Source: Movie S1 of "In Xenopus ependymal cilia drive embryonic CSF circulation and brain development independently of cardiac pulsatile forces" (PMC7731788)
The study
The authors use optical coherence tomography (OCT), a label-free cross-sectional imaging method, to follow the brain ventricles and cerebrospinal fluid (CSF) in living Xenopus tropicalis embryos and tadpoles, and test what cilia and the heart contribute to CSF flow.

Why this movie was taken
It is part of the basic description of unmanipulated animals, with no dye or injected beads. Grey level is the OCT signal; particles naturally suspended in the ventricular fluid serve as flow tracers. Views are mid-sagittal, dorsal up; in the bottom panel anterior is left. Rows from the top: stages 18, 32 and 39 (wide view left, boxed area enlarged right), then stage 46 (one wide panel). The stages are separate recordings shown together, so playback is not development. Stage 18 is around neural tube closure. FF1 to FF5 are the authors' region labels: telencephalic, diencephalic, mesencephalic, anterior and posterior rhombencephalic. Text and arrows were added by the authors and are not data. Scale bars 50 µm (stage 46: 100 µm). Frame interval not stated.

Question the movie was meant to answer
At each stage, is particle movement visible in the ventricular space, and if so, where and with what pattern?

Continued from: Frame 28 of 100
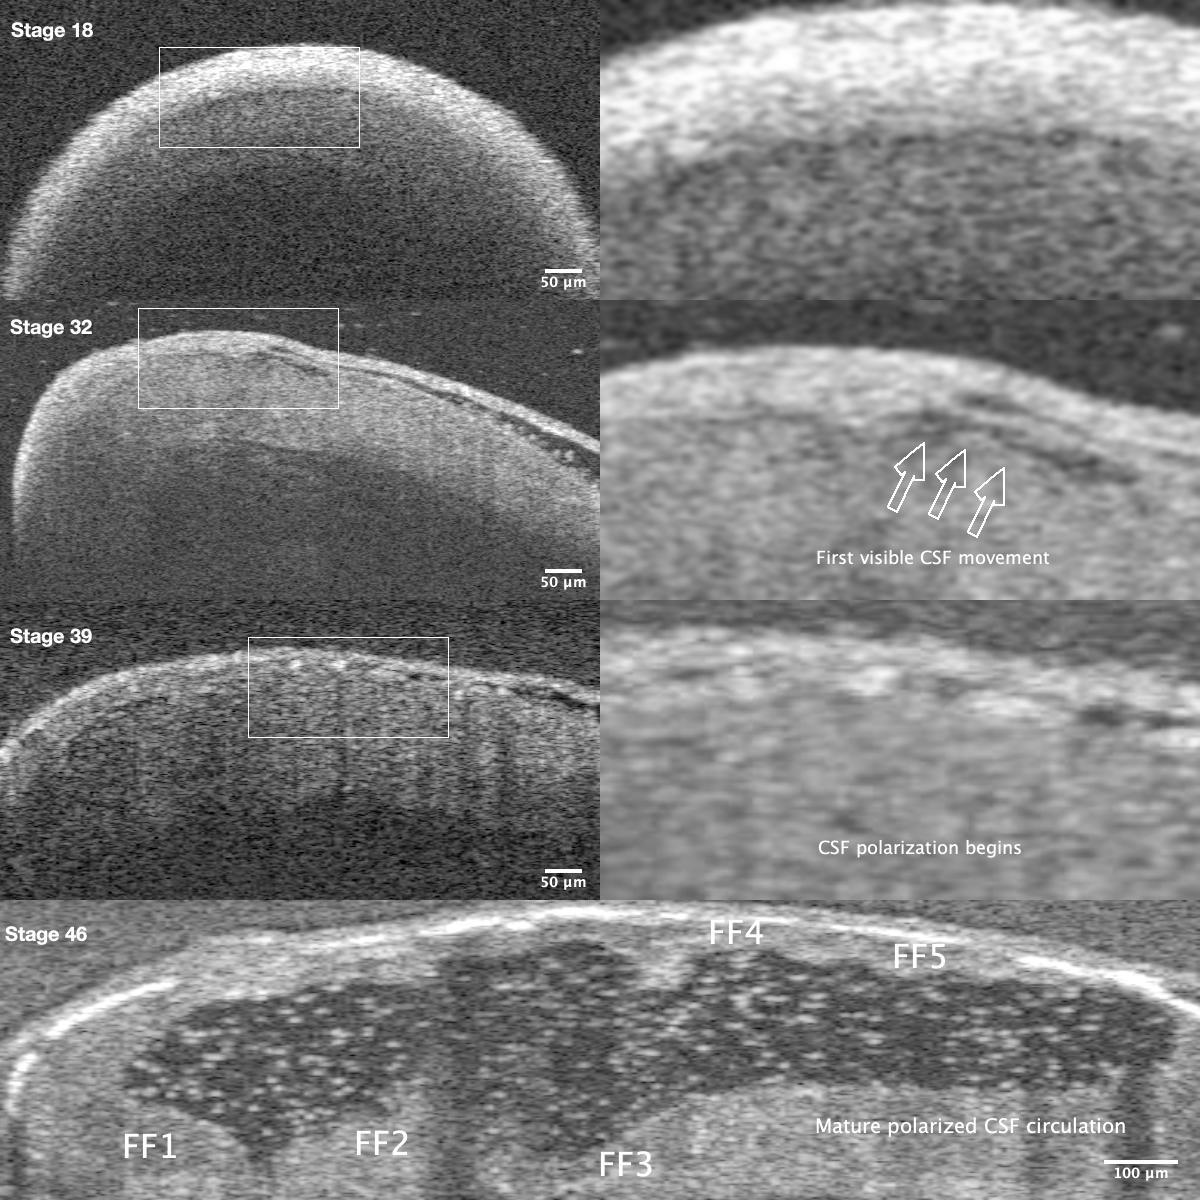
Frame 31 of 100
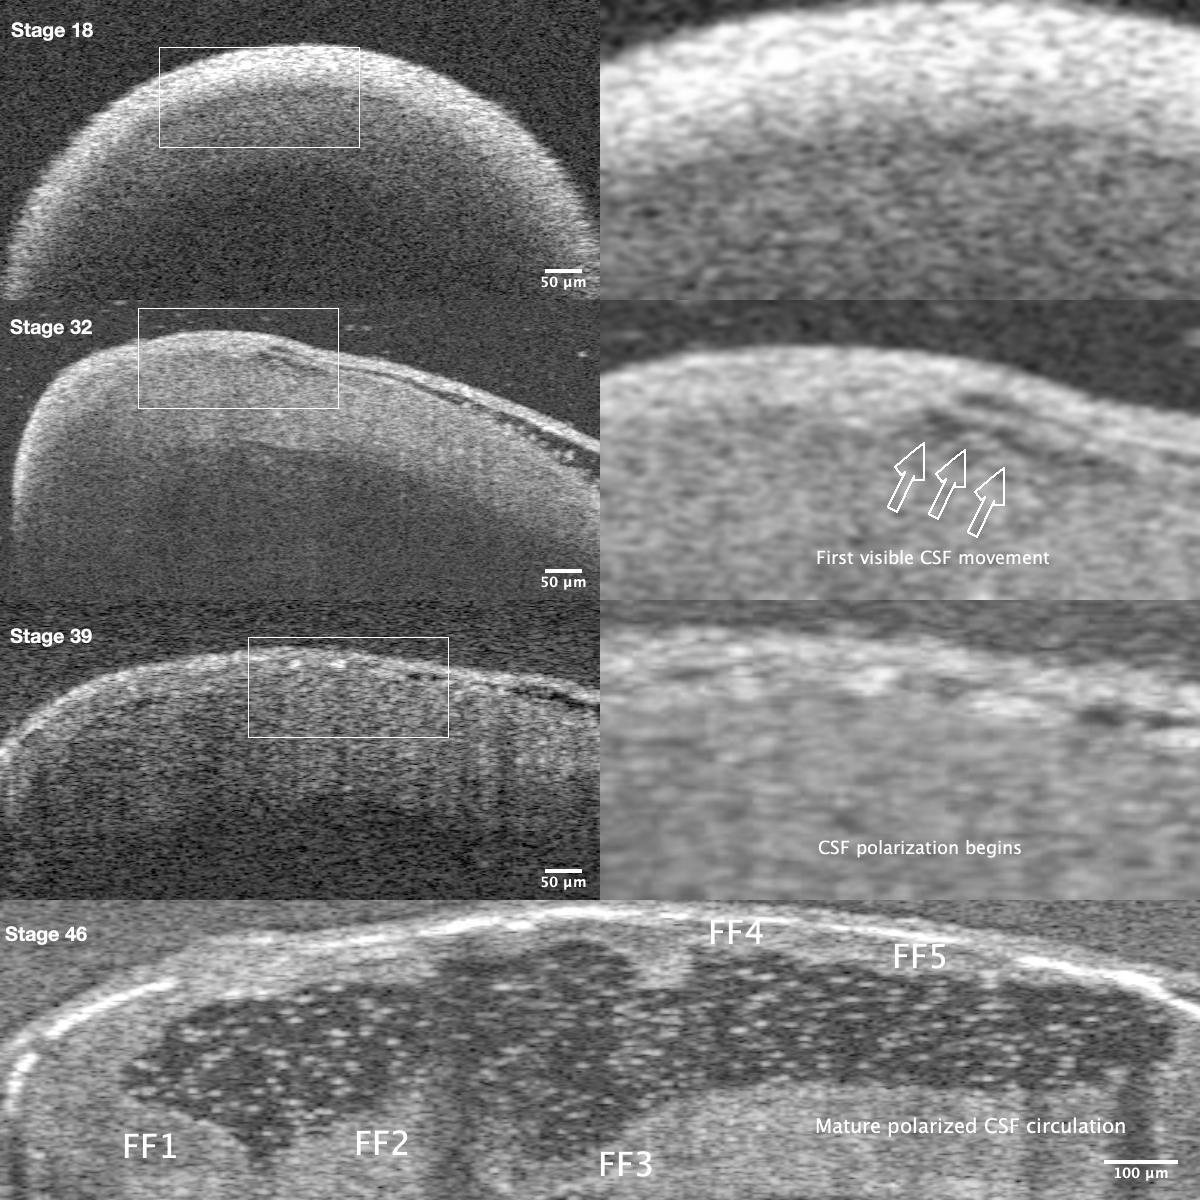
In the stage 32 embryo, the deeper slit stays largely open beside the arrows, while its tailward stretch becomes paler and more broken. The skin holds still and no particle travels along the slit. Uneven fading of this sort is what a very narrow space gives when tissue speckle or slight wall contact changes its look, so neither flow nor a rhythm is shown.

Outside the embryo, particles continue to drift tailward along the skin, again fitting epidermal ciliary flow.

In the stage 46 tadpole the circulation persists: CSF moves headward under the hindbrain roof, tailward over its floor and along the deep midbrain, and the walls do not move. At stage 39 the headward movement under the roof continues, with the headward part of the enlarged view sinking while the tailward part rises. Together these directions describe one slow loop, which fits the authors' label that CSF polarization is beginning. Stage 18 shows no visible change beyond speckle.

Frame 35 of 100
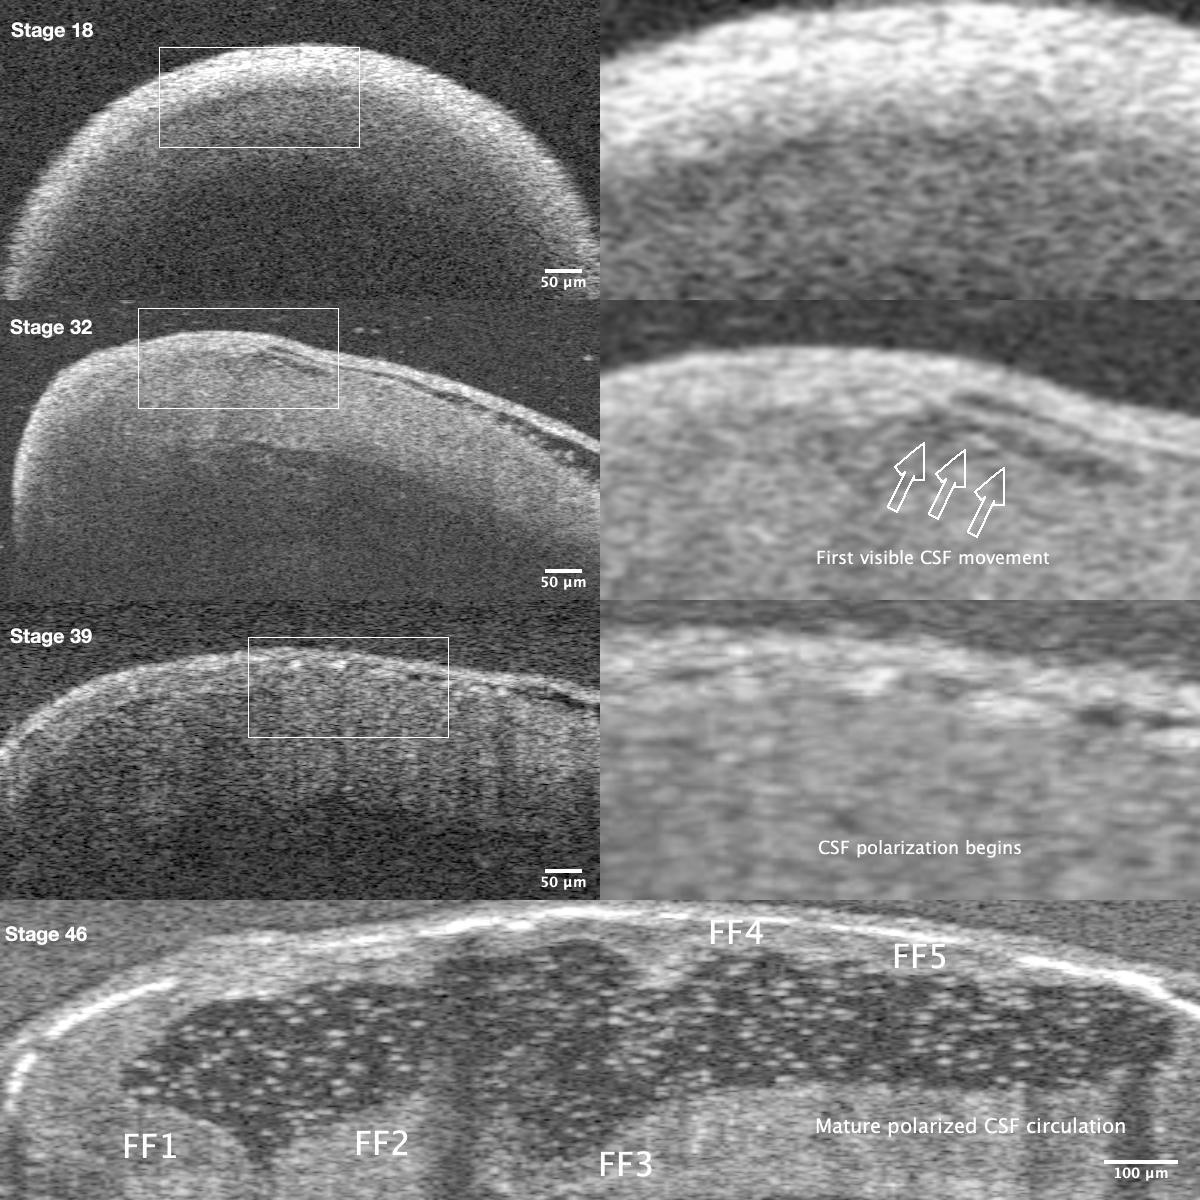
In the stage 32 embryo, the slit at the arrows remains open with little net change, and no particle passes along it. The scattering zone beneath it is more revealing. Its grain is replaced almost completely from one frame to the next, while the skin above and a dimmer layer deeper down both keep theirs. Poor signal cannot explain this, because the deeper layer is the dimmer one. The zone is probably the early ventricle, filled with small scatterers that jostle or flow, with the steadier layer as its floor. No common direction emerges, so random jostling would explain the change as well as flow.

Outside this embryo, particles again drift tailward along the skin, consistent with epidermal ciliary flow.

The stage 46 CSF keeps streaming headward under the hindbrain roof and tailward over its floor, both at about 7 µm per frame, within stationary walls. At stage 39 the slow headward drift beneath the roof persists. Stage 18 shows no resolvable fluid movement.

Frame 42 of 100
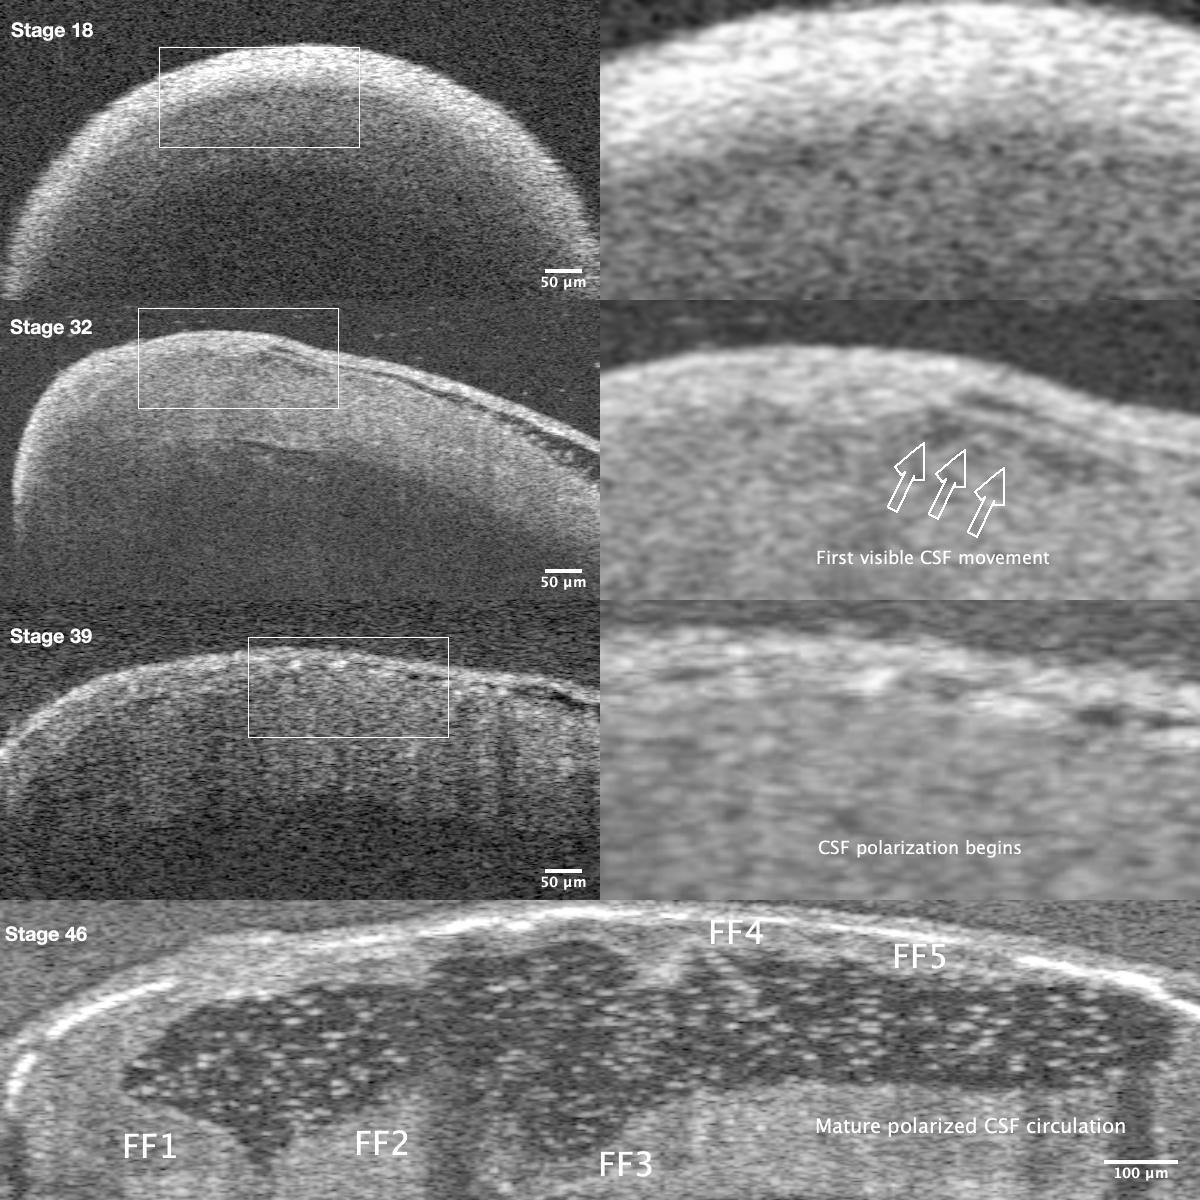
In the stage 32 embryo, a compact, strongly scattering spot appears in the dark slit between the middle and last arrow tips and stays there for several frames, while the skin contour and both slits keep their positions. That persistence is longer than ordinary speckle flicker. It does not travel along the slit, so a brief contact between walls or a scatterer held at the wall is more likely than a particle carried by CSF. The slit at the first arrow softens over the same frames.

The stage 46 CSF keeps its fixed circulation: about 10 µm per frame headward under the hindbrain roof, about 8 µm per frame tailward over its floor, with slower turning in the midbrain and forebrain. The ventricular walls hold their outline. This again fits steady ciliary driving. At stage 39 the texture beneath the roof still moves headward past fixed skin, and the tailward side still rises. Stage 18 shows no resolvable fluid movement.

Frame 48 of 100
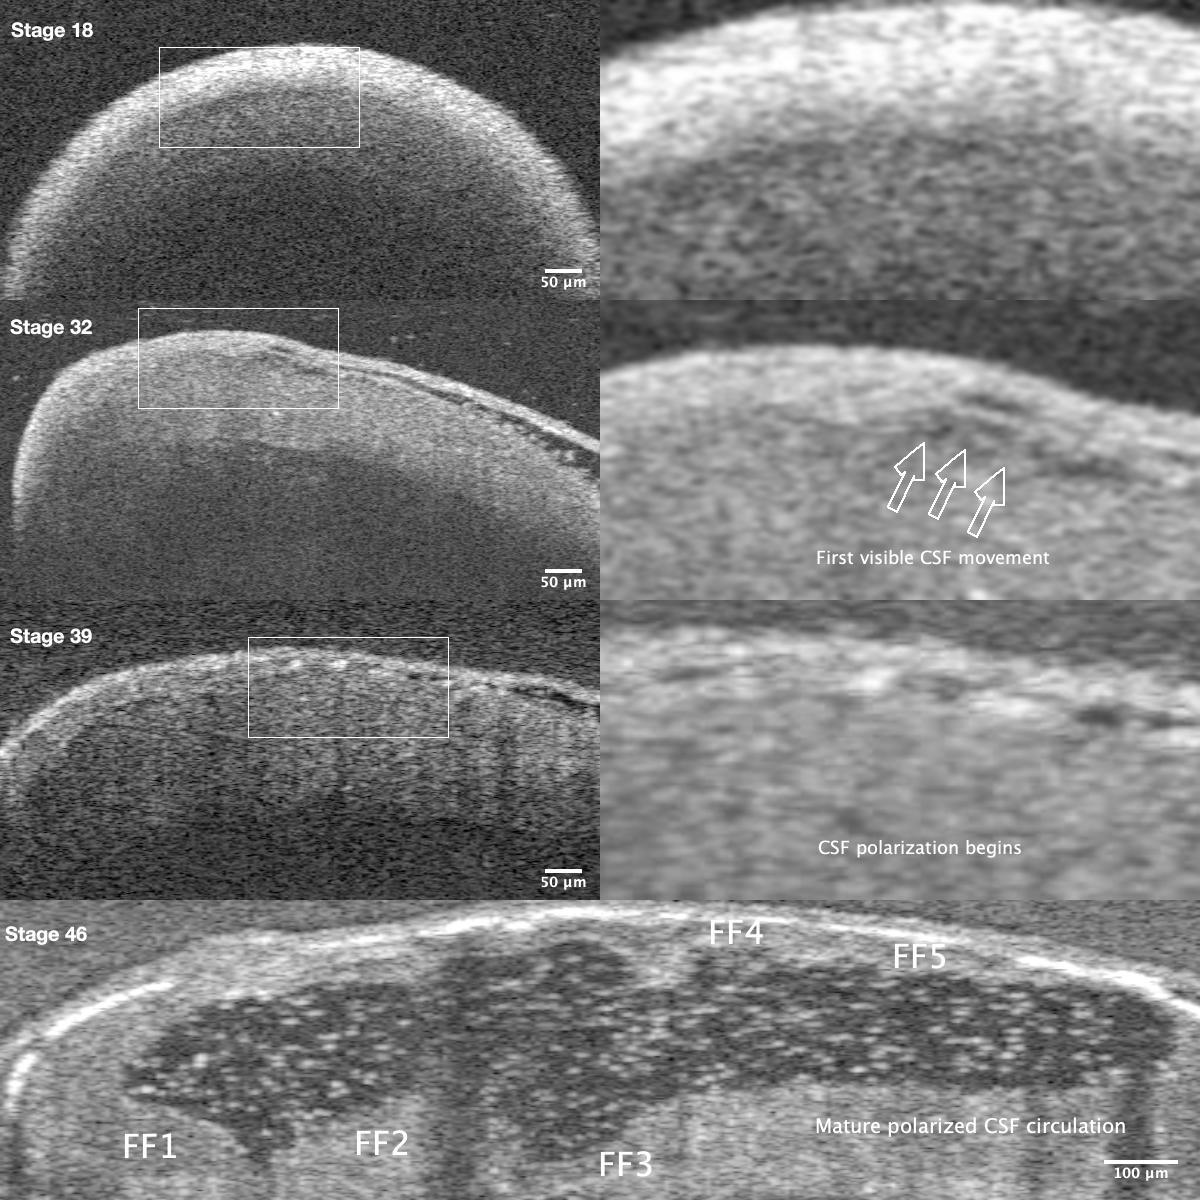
In the stage 32 embryo, the slit at the arrows now looks like two dark pockets with a scattering stretch between them. The stretch stays in place, which makes a carried particle unlikely: neural walls lying close together, or a fold crossing the imaging plane, would interrupt the slit at one place.

Deeper in the same head, a compact bright scatterer becomes clear over the last few frames without travelling. It lies in the zone whose grain renews at almost every frame, which I take to be the lumen, so a particle or cell entering the imaging plane is the likeliest reading.

The stage 46 CSF still streams headward under the hindbrain roof and tailward over its floor, while fluid at the back of FF2 rises and the FF1 floor moves headward. At stage 39 the slow loop continues: headward beneath the roof, rising tailward of it, with the skin still. Stage 18 shows no resolvable flow.

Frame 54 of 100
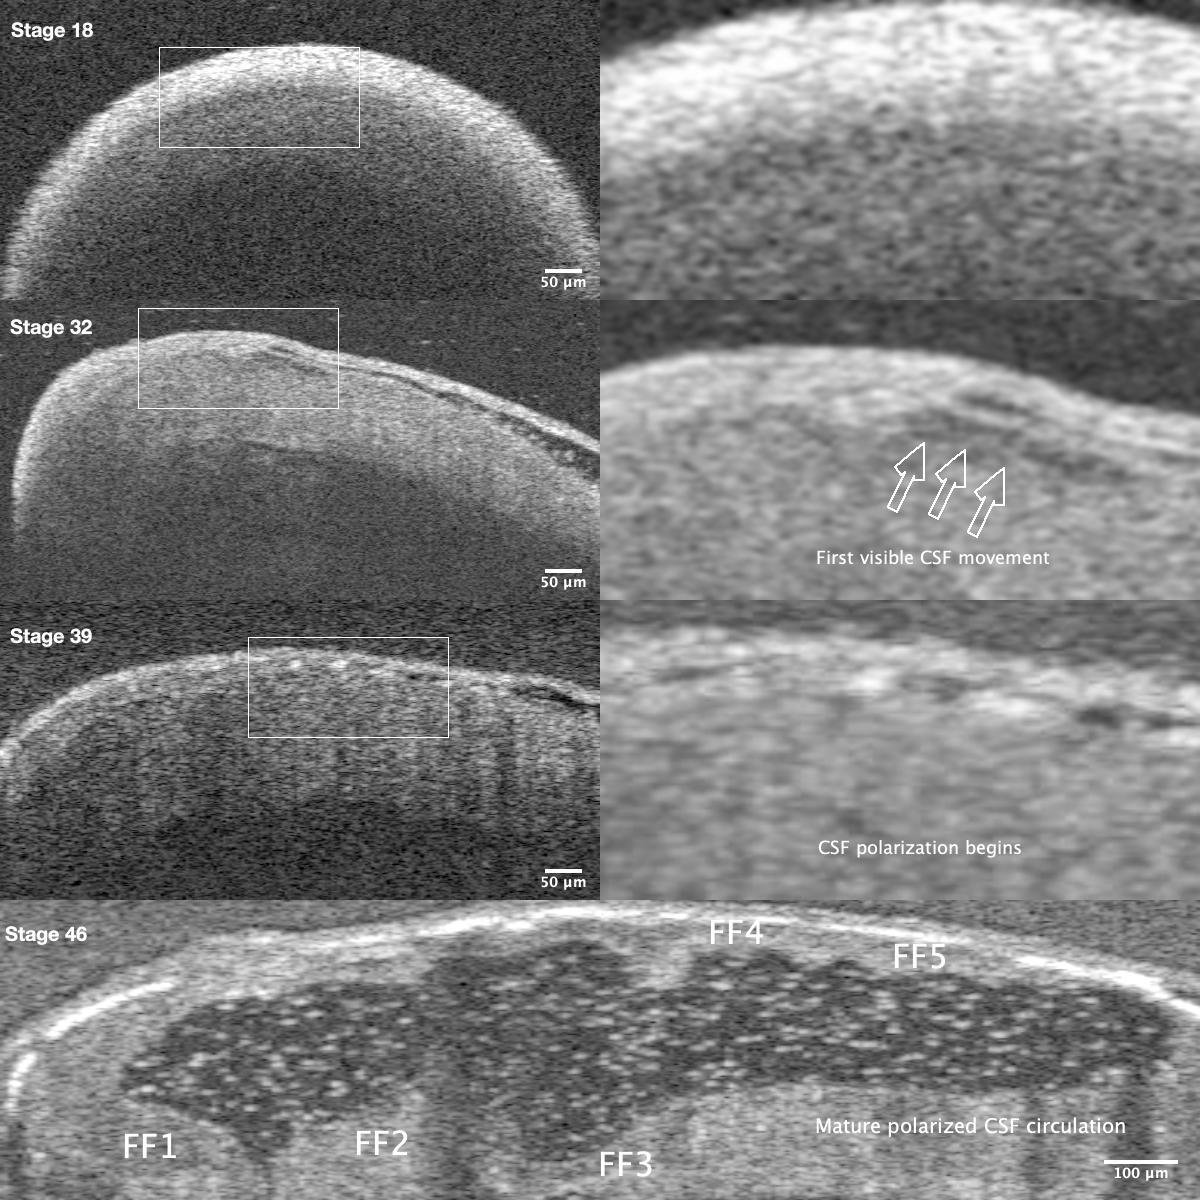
In the stage 32 embryo, the compact scatterer deep in the head weakens over several frames and is gone by the end, while the skin holds still. Something small has probably passed out of the imaging plane. It fades without travelling, so it gives no flow direction, although its place in the fast-renewing zone fits a particle or cell suspended in the lumen.

The slit above it becomes a more continuous dark line past the arrows, so the two pockets I described are not separated by a permanent fold. No particle runs along it, and directed CSF flow remains unshown at this stage. Outside, particles again lie farther tailward along the skin, consistent with epidermal ciliary flow.

The stage 46 CSF keeps circulating in the same directions: headward under the hindbrain roof at about 11 µm per frame, tailward over the floor at about 7. At stage 39 the texture beneath the roof still creeps headward and the tailward side still rises. Stage 18 shows no resolvable flow.

